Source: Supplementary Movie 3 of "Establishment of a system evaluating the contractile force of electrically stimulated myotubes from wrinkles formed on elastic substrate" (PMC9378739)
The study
The authors grow myotubes (muscle cells differentiated in culture from mouse satellite cells of the extensor digitorum longus muscle) on a soft, Matrigel-coated silicone gel with a plasma-hardened surface. They stimulate them with electric pulses and test whether wrinkling of the gel can be used to assess contractile force.

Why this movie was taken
It illustrates the image analysis. It is a single-panel, greyscale phase-contrast movie with no fluorescent marker. The thin white lines are not part of the sample: software drew them where it detected wrinkles, by subtracting a relaxed frame from the other frames, thresholding, thinning to lines and removing segments under 20 pixels. Cell contours were meant to be masked out. The usual stimulus was 20 mA, 20 ms pulses at 1 Hz; the exact setting and any drug treatment are not stated for this movie. Movies were acquired at 200x and 16 frames per second; the playback timing of this file is not confirmed. No clock or scale bar is visible.

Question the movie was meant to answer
How well do the software-drawn lines correspond to features of the gel in the underlying image over time?

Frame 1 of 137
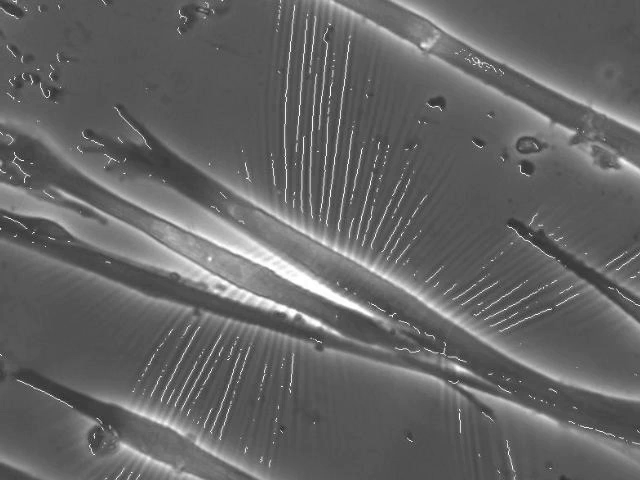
These are multinucleated myotubes, fused from mouse satellite cells and lying as long, roughly parallel, partly converging cables on a soft gel with a stiffened skin. In skeletal muscle generally, an electric pulse depolarises the membrane, voltage sensors open ryanodine receptors, and released calcium lets myosin pull on actin until SERCA pumps the calcium back. Adhesions, probably integrins bound to Matrigel laminin, pass that shortening to the gel; its skin buckles into ridges across the direction of compression and should flatten as the cell relaxes. The experiment asks whether traced wrinkles can report this force.

The central myotubes are already compressing the gel: ridges fan out from both flanks of the bundle, mostly across its long axis, reaching far into cell-free gel. Because tracing follows subtraction of a relaxed frame, the many traced ridges suggest tension above that reference, probably a contraction under way, though one frame cannot separate a twitch from sustained tone.

The lines follow the strongest ridges well but break up or miss fainter ones, and the ridges visible in the bright gaps between myotubes are largely untraced. Lines also mark debris, myotube tips and some cell edges, perhaps because contraction displaced them, so total line length is not purely wrinkling.

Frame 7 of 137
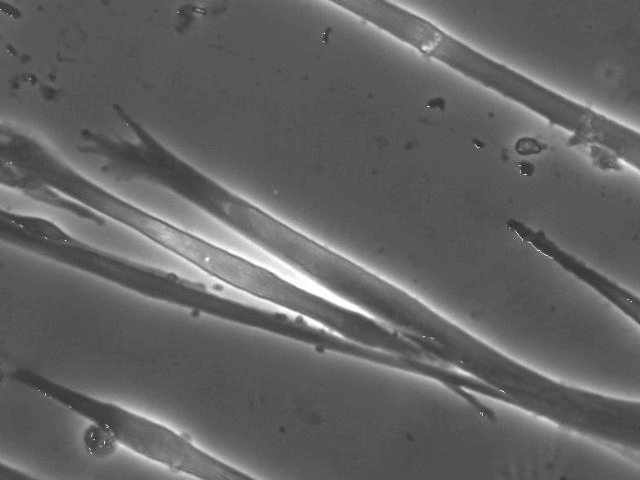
The myotubes relax over this interval, so most of the tension in the first frame was a transient contraction rather than sustained tone. Ridges hold through frame 2, weaken in frame 3, retreat toward the bundle in frame 4 and have almost gone by frame 6, about a quarter of a second if playback is at 16 frames per second. Underneath, SERCA is probably clearing calcium and cross-bridges are detaching, so the elastic gel pulls its skin flat and re-extends the cells.

The ridges between the myotubes flatten too, confirming that the tracing missed real wrinkles there. Traces also fade sooner than the ridges: in frame 4 many faint ridges are unmarked, so weak late tension is under-read. Conversely, lines on debris and myotube tips outlast the wrinkles and thin out by frame 7. Residual shortening may still displace these objects after compression falls below the buckling threshold, though slow gel recoil could do the same. Faint, untraced ridges near the lower right may be present in the relaxed reference.

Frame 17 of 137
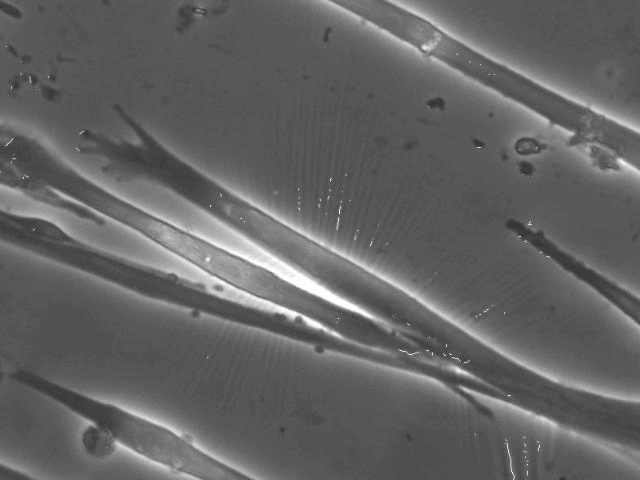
The myotubes rest through most of this interval, then begin a new contraction. From frame 9 to frame 16 the gel beside them stays flat and no lines are drawn. By frame 17 ridges fan out from both flanks of the bundle, so compression crosses the buckling threshold within a single frame, faster than the earlier decay. Calcium release and cross-bridge attachment probably outpace calcium reuptake. Because the movie opened on a contraction already fully developed, the 16 frames from there to this onset are only a lower limit on the stimulus period.

The tracing again under-reads weak tension: only the strongest ridges on the upper flank and near the lower right are marked, in fragments, while the fan below the bundle is almost untraced. Lines also return on myotube tips, the bundle's junction and debris, probably because shortening moves them. The lower-right ridges persist untraced at rest, supporting their presence in the reference; they may reflect resting tension or permanent creasing.

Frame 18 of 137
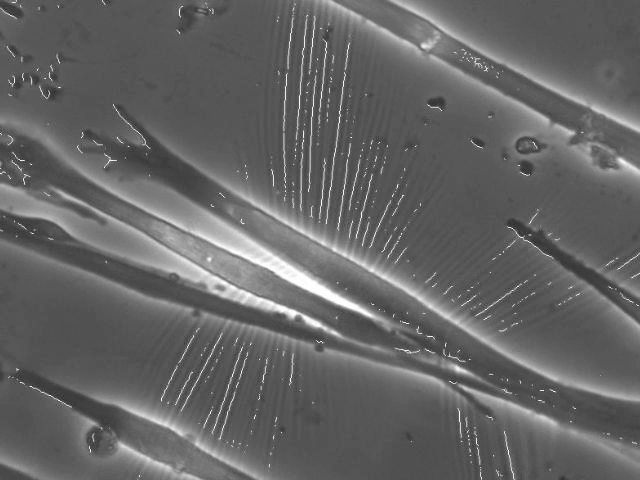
The myotubes strengthen the twitch sharply within a single frame, as cross-bridge force probably builds while calcium is still high. Ridges that were faint a frame ago darken, and the fan widens along the bundle; the upper fan already ran faintly most of the way to the neighbouring myotube and now stands out along that whole path. The lower fan extends well into open gel, and ridges cross the bright gaps inside the bundle. Many ridges deepen near their earlier positions, as expected if skin and gel stiffness set the spacing and compression beyond threshold sets the height [PMC9010416].

The tracing now follows the strongest ridges closely on both flanks, but it exaggerates the rise: ridge contrast in the upper fan grows four- to fivefold while traced length on the gel grows almost twentyfold, because many ridges cross the threshold together. Outer ridges and those between the myotubes remain untraced.

Debris and tips beyond the bundle's upper-left ends are outlined where no ridges form; they have moved toward the junction, so gel there is drawn toward the shortening cells and these lines report displacement. A traced edge on the lower-left myotube shows incomplete contour masking.

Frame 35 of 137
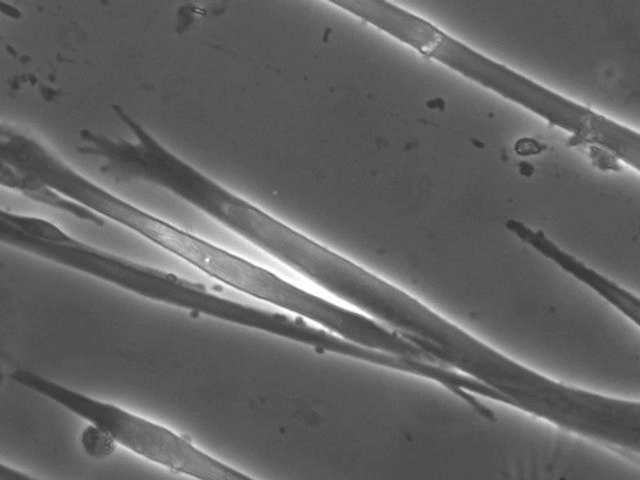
The myotubes hold this twitch to about frame 21, release it quickly and then rest through frame 35. At frame 21 the ridges remain long and strongly traced, so force is probably sustained while activating calcium stays high. By frame 24 the upper and lower fans have nearly flattened, while the fan toward the right-hand myotube lingers. By frame 27 the gel is flat, consistent with calcium reuptake, cross-bridge detachment and elastic recoil. Matching this relaxation to the first one gives a spacing of about 19 frames, so 1 Hz pacing and 16 frames per second playback do not both fit.

Tracing again disappears before the faintest ridges, while marks on debris, tips and the bundle's junction survive at frame 24, when little wrinkling remains. At rest almost no lines are drawn, so false detections mainly accompany movement. The lower-right ridges persist untraced, as in the previous rest.

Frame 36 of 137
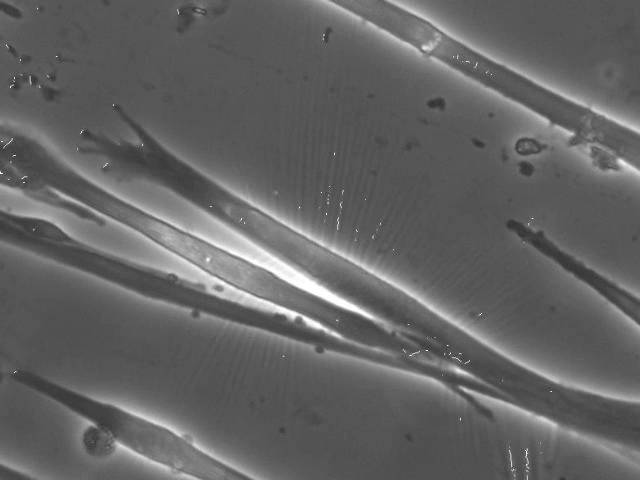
The myotubes start a third twitch, and compression passes the gel's buckling threshold within one frame: the gel was flat beside the bundle at frame 35, and now faint ridges fan from both flanks. Calcium release has probably just recruited cross-bridges, with force still rising, since these ridges are much fainter than at the last peak. The fans reappear along much the same stretches as at frame 17, so stable adhesions and skin mechanics probably set where the gel buckles. Onset to onset is 19 frames, and the ridges are caught at almost the same faint stage, so pacing is regular.

The tracing again lags the gel: it marks only fragments of the upper fan and the strongest lower-right ridges, which deepen from their faint resting form, while the lower fan is almost unmarked. Meanwhile debris, tips, the junction and texture inside the upper-right myotube are already speckled, probably by displacement and incomplete masking. At onset, non-wrinkle marks therefore make up more than half of the signal.

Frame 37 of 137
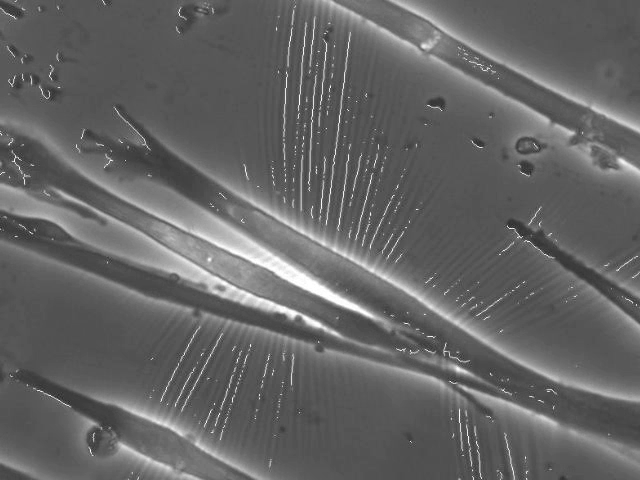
The myotubes drive the third twitch from threshold to strong contraction in one frame, repeating the abrupt rise of the second twitch; calcium is probably still high and cross-bridges are adding force. Faint ridges deepen and lengthen: the upper fan now spans the gel to the neighbouring myotube, the lower fan is well developed, and ridges cross the bright gaps inside the bundle. Ridges also appear around the right-hand myotube's tip and beyond it, so that cell probably contracts too, although strain from the bundle could contribute.

The traces follow the real ridges closely in direction and position, but many weaker ridges between them stay unmarked. Lines also stop short of the bundle, although ridges visibly continue through the halo to its edge, so wrinkle length is truncated there, probably by contour masking or poor contrast. Several debris particles are marked mainly along one edge, as a small displacement would produce, which supports gel movement as the source of those false lines.

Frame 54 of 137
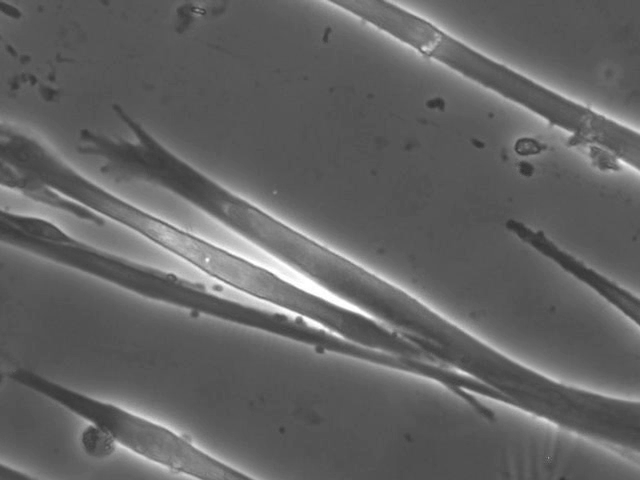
The myotubes hold the third twitch to about frame 40, release it by frame 45 and rest through frame 54, repeating the second twitch's course. At frame 40 ridges around the right-hand myotube are strongly developed, and traces in the upper fan are long at nearly fixed positions; cross-bridge force is probably near its peak. By frame 43 only faint ridges remain, as calcium reuptake and cross-bridge detachment probably let the gel recoil. This relaxation comes about 19 frames after the previous one, supporting regular pacing. The fan facing the right-hand myotube again lingers about a frame longer than the upper fan, so that cell may relax later, though slow local gel recoil could explain it.

Tracing has almost vanished from the upper fan at frame 43, although faint ridges persist, while debris and myotube tips stay outlined. At frame 45 the surviving marks cluster on the right-hand myotube and nearby debris. They clear by frame 47, then return at frames 49 and 50 with no wrinkles, as the whole field shifts slightly in one direction. These sharp edges thus respond to tiny movements and say little about that cell's tension. At rest the lines are otherwise essentially gone, and the lower-right ridges again persist untraced.

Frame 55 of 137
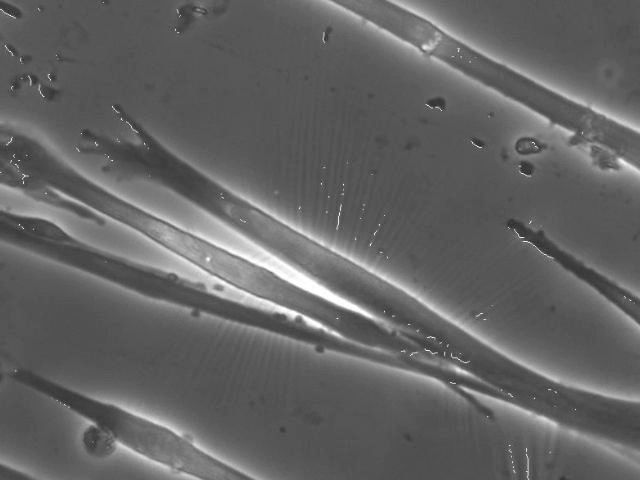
The myotubes begin a fourth twitch: the gel beside them was flat one frame ago, and fine ridges now fan from both flanks of the bundle. Cross-bridge force is probably still climbing after calcium release, because the ridges are faint. This onset comes 19 frames after the last, so the rhythm stays regular, as expected for paced cells.

The upper ridges already run far toward the neighbouring myotube, so even weak compression buckles a long stretch of skin. Only short pieces of a few upper ridges are traced, and the lower fan is almost unmarked, so trace length here reflects contrast rather than true wrinkle length.

The bundle's junction, debris and myotube tips again carry much of the signal. Several debris particles and the right-hand myotube's tip are marked on the side facing the bundle, but they move slightly away from it, together with the gel around them. The lines therefore mark the edges these objects leave behind; gel on this flank is not being drawn in toward the bundle, and the pull runs mainly along the bundle's axis.

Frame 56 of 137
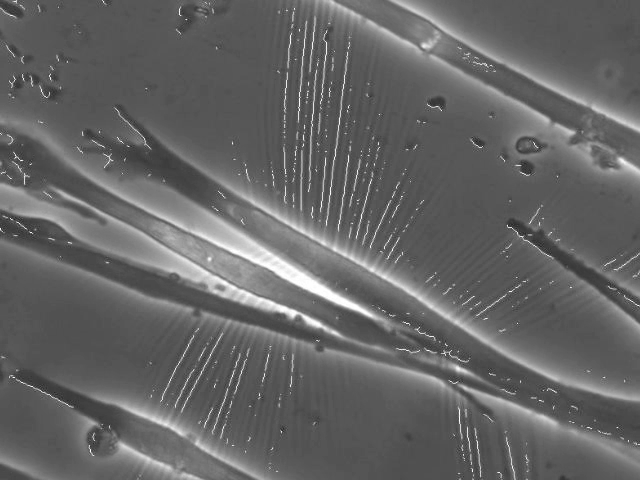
The myotubes build the fourth twitch to strong contraction within one frame, the third time this rise has been caught, so the paced response is highly repeatable. Cross-bridges are probably still being recruited while calcium is high. The ridge best traced at onset stays near its place as it deepens, and its neighbours strengthen around it, so added force mainly amplifies an existing pattern. The fan also widens: new ridges appear toward the bundle's upper-left end, and ridges that faded just short of the neighbouring myotube now reach it.

Fragments become long lines that follow real ridges well, but the fan's outer ridges and those crossing the bright gaps remain untraced, so trace length still jumps more abruptly than the wrinkling.

The lower-left myotube gains a long false line along its edge, and short ridges appear on its far side. It probably contracts too, though the bundle's pull could move it.

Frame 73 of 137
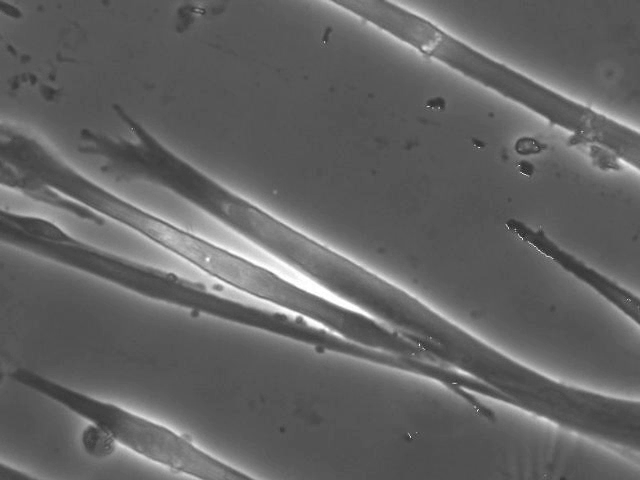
The myotubes hold the fourth twitch to about frame 59, release it by frame 62 and rest through frame 73. At frame 59 the fans stay long, and ridges between the bundle and right-hand myotube are more fully traced. Cross-bridge force is probably near its peak. Ridges on the far side of the lower-left myotube also strengthen. At frame 62, when the bundle's upper-left half has almost returned, that myotube is still clearly displaced along its length, making its own contraction more likely. Only faint ridges remain by then, probably as calcium is pumped away and the gel recoils, 19 frames after the same stage of the third twitch.

As before, traces vanish before the faintest ridges, while debris and cell tips stay outlined. The marks on the right-hand tip and debris nearly clear by frames 66 to 68, then flicker back at frames 69, 70 and 73 although the gel beside the bundle is flat. At those moments the whole field shifts slightly in one direction, unlike the convergence of a twitch, so small movements of the dish or stage explain the marks better than residual tension. The lower-right resting ridges are briefly traced at frames 69 and 70, probably for the same reason.

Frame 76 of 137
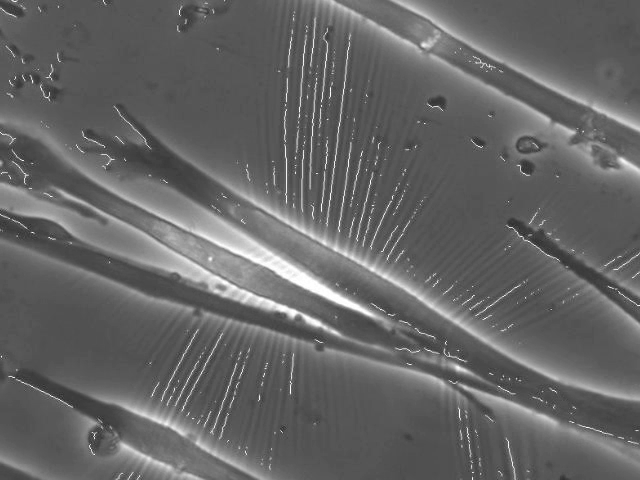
The myotubes fire a fifth twitch 19 frames after the fourth began, and most of its force develops in one step. Faint ridges flank the bundle at frame 74, the fans are long and dark at frame 75, and by frame 76 ridge contrast has risen by only about another fifth. The fast phase probably reflects calcium release and cross-bridge recruitment. The slowing suggests that force is nearing balance with the stretched gel, although activation may persist. Ridges again form beyond the lower-left myotube, where they appeared in the last twitch, supporting its own contraction.

This late rise shows the tracing saturating: from frame 75 to 76 ridges in both fans deepen clearly, yet traced length on the gel grows by only about 4%, as some broken lines join, others fragment and a few disappear. Line length therefore overstates the first rise and then barely reports further force. Ridges crossing the bright gaps and the halo beside the bundle remain untraced, whereas texture inside the upper-right myotube is marked without any ridge there, probably because its contents shift and masking is incomplete.

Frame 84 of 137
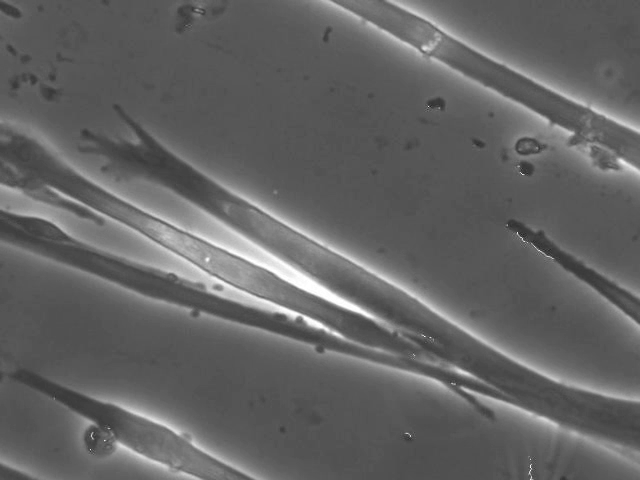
The myotubes hold the fifth twitch through frame 77, begin to release it by frame 79 and are back at rest by frame 83. Force rose mostly in one step but takes several frames to fall, as expected if calcium reuptake and cross-bridge detachment are slower than activation, though gel recoil could add delay. The ridges reach the same faint stage at frame 81, 19 frames after the fourth twitch did.

Release is uneven. Traces below the bundle toward the lower right largely drop out by frame 79, while those facing the lower-left and right-hand myotubes last to frames 80 and 81. At frame 81 the lower-left myotube is still displaced along its length about three times or more as far as the bundle's upper-left ends, so that cell itself probably relaxes later. Near the right-hand myotube, later relaxation or slow gel recoil could both explain the delay.

At frame 81 wrinkles are nearly gone, yet debris, tips and cell interiors remain marked, so these signals outlast buckling. By frame 84 most have cleared, and the marks left on the right-hand tip and some debris are shrinking as these objects creep back to their resting positions. One lower-right resting ridge also remains traced, perhaps now slightly deeper than its reference.

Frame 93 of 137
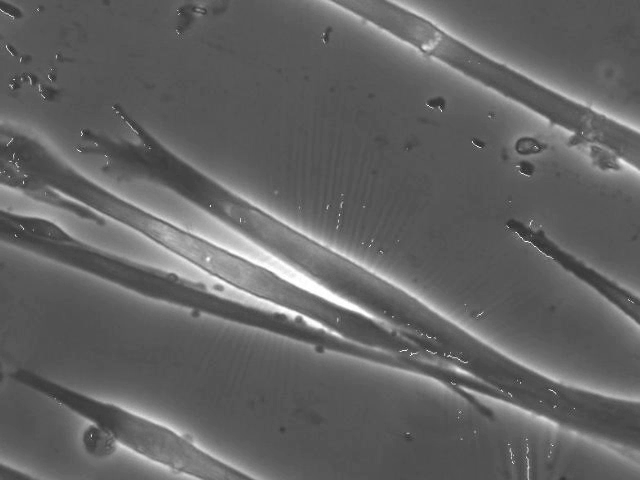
The myotubes finish resting and begin a sixth twitch, 19 frames after the fifth began, so the rhythm holds. The gel beside the bundle stays flat through frame 91, and by frame 93 fine ridges fan from both flanks. Force is probably still climbing as released calcium recruits cross-bridges, since these ridges are as faint as at earlier onsets.

The right-hand tip's marks, still present at frame 85, are gone by frame 86 and return with this twitch. Slow gel recoil or fading residual tension thus carries such objects home a few frames after the wrinkles flatten. The lower-right resting ridges lose their traces by frame 89, then regain them at frames 90 and 91, before the bundle's fans appear; slight local tension or threshold flicker could explain this.

Tracing catches only dots and short pieces of the upper fan and misses the lower fan beside the bundle, while debris, tips and the junction already supply most of the signal.

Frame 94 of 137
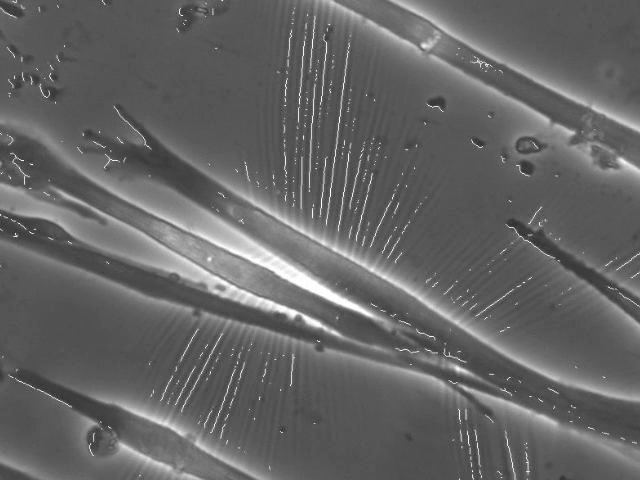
The myotubes bring the sixth twitch from threshold to strong contraction in one frame, as in the earlier rises that were caught, so the response shows no obvious fatigue. Cross-bridges are probably still being recruited while calcium is high. The faint upper ridges deepen and reach the neighbouring myotube, the lower fan reaches the lower-left one, and evenly spaced ridges cross the bright gaps inside the bundle. The upper-right myotube is probably active too: the bright partition inside it slides along the cell, while debris on the gel beside it hardly moves in that direction. It raises no fan of its own here, so its force may stay below the buckling threshold, or a stretch outside the view may be pulling it.

Long traces lie along real ridges, but the upper fan's outer ridges, the gap ridges and those in the halo remain unmarked. Near the lower right, ridges closer to the bundle's junction gain lines while the one best traced at onset becomes fragmented, so local trace length need not rise with force. Many drawn specks look shorter than 20 pixels, so this overlay may precede that filter or have been rescaled.

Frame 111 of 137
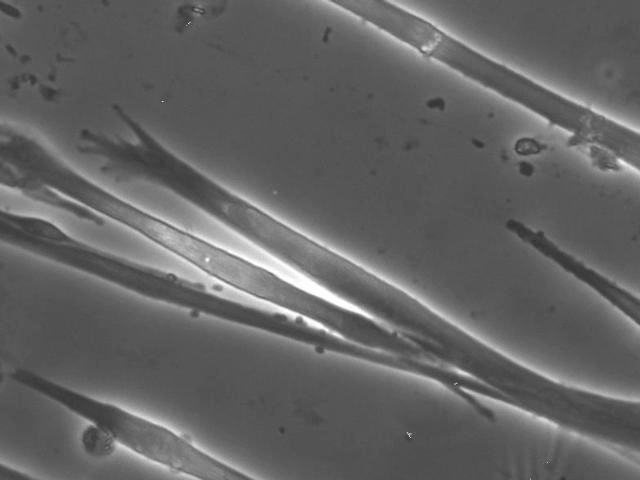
The myotubes hold the sixth twitch to about frame 97, release most of it by frame 100 and rest through frame 111. At frame 97 the fan facing the right-hand myotube and the ridges beyond the lower-left one gain traces, so force is probably near its peak. At frame 100 only faint ridges remain, 19 frames after the fifth twitch reached this stage. With calcium probably cleared and cross-bridges detached, the gel recoils essentially fully, with no sign of baseline tension accumulating across twitches.

At frame 100 nearly all the upper fan's traces are gone, while debris, tips and the junction stay marked. The right-hand tip's marks persist at frame 103 and clear by frame 105, as displaced objects creep home. They return at frames 107 and 108 with some debris and lower-right marks, then clear again. This return coincides with a small shift of the field in one direction and no wrinkling, so it reflects jitter rather than tension. By frame 111 only specks remain, and the lower-right resting ridges are essentially untraced.

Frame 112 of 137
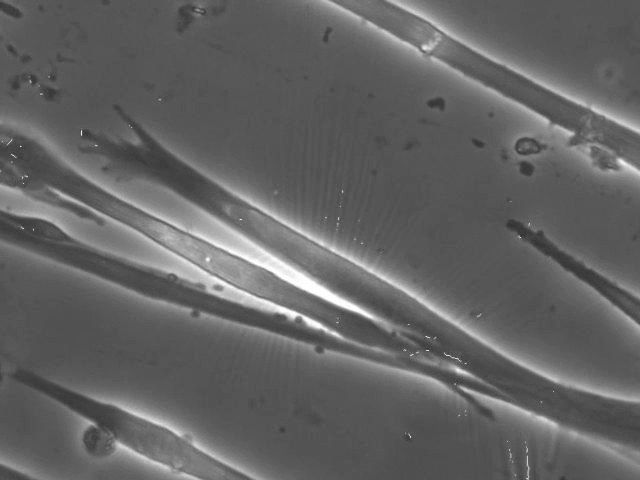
The myotubes start a seventh twitch, again crossing the buckling threshold within one frame: the gel was flat beside the bundle at frame 111, and faint ridges now fan from both flanks. The last five onset-to-onset intervals are each 19 frames, as expected if every pulse triggers calcium release and cross-bridges recruit with little variation in delay. The bundle is already shortening slightly as the gel buckles: its upper-left half has moved toward the junction, and features near the junction have moved the opposite way. These shifts meet in the bundle's middle, so the little net movement of some particles there marks the centre of convergence, where cells and gel are squeezed most; it does not show tension without shortening. No ridges are evident beyond the lower-left myotube, whose weaker or later compression may not yet buckle the skin.

The tracing catches one broken ridge in the upper fan and two stronger ones near the lower right, but misses nearly all of the lower fan. Lines on the junction, cell interiors, the bundle's upper-left ends and debris outweigh the true wrinkle signal, so at onset the total mixes buckling with slight motion.

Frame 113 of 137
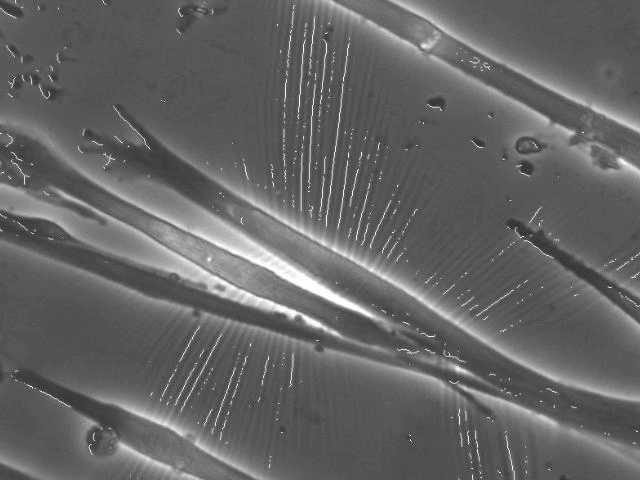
The myotubes carry the seventh twitch from threshold to strong contraction in one frame, with no visible loss of strength, as cross-bridges probably add force while calcium is still high. Shortening is now obvious from both sides: the bundle's upper-left half moves toward the junction by about a third of the ridge spacing, and features near the junction move back toward it by a similar amount or more. The bundle shortens by about 2% across its middle and only about 0.5% nearer the upper-left ends, so contraction concentrates where the fans arise. A large particle on the lower-left myotube also shifts along that cell, and ridges appear on its far side, so its compression had probably been below threshold at onset.

The upper fan gains long traces along real ridges, but its outer ridges and those crossing the bright gaps stay unmarked. Lines outlining the upper-left tips and debris appear where no ridges form, consistent with this inward pull, so they report displacement rather than buckling.

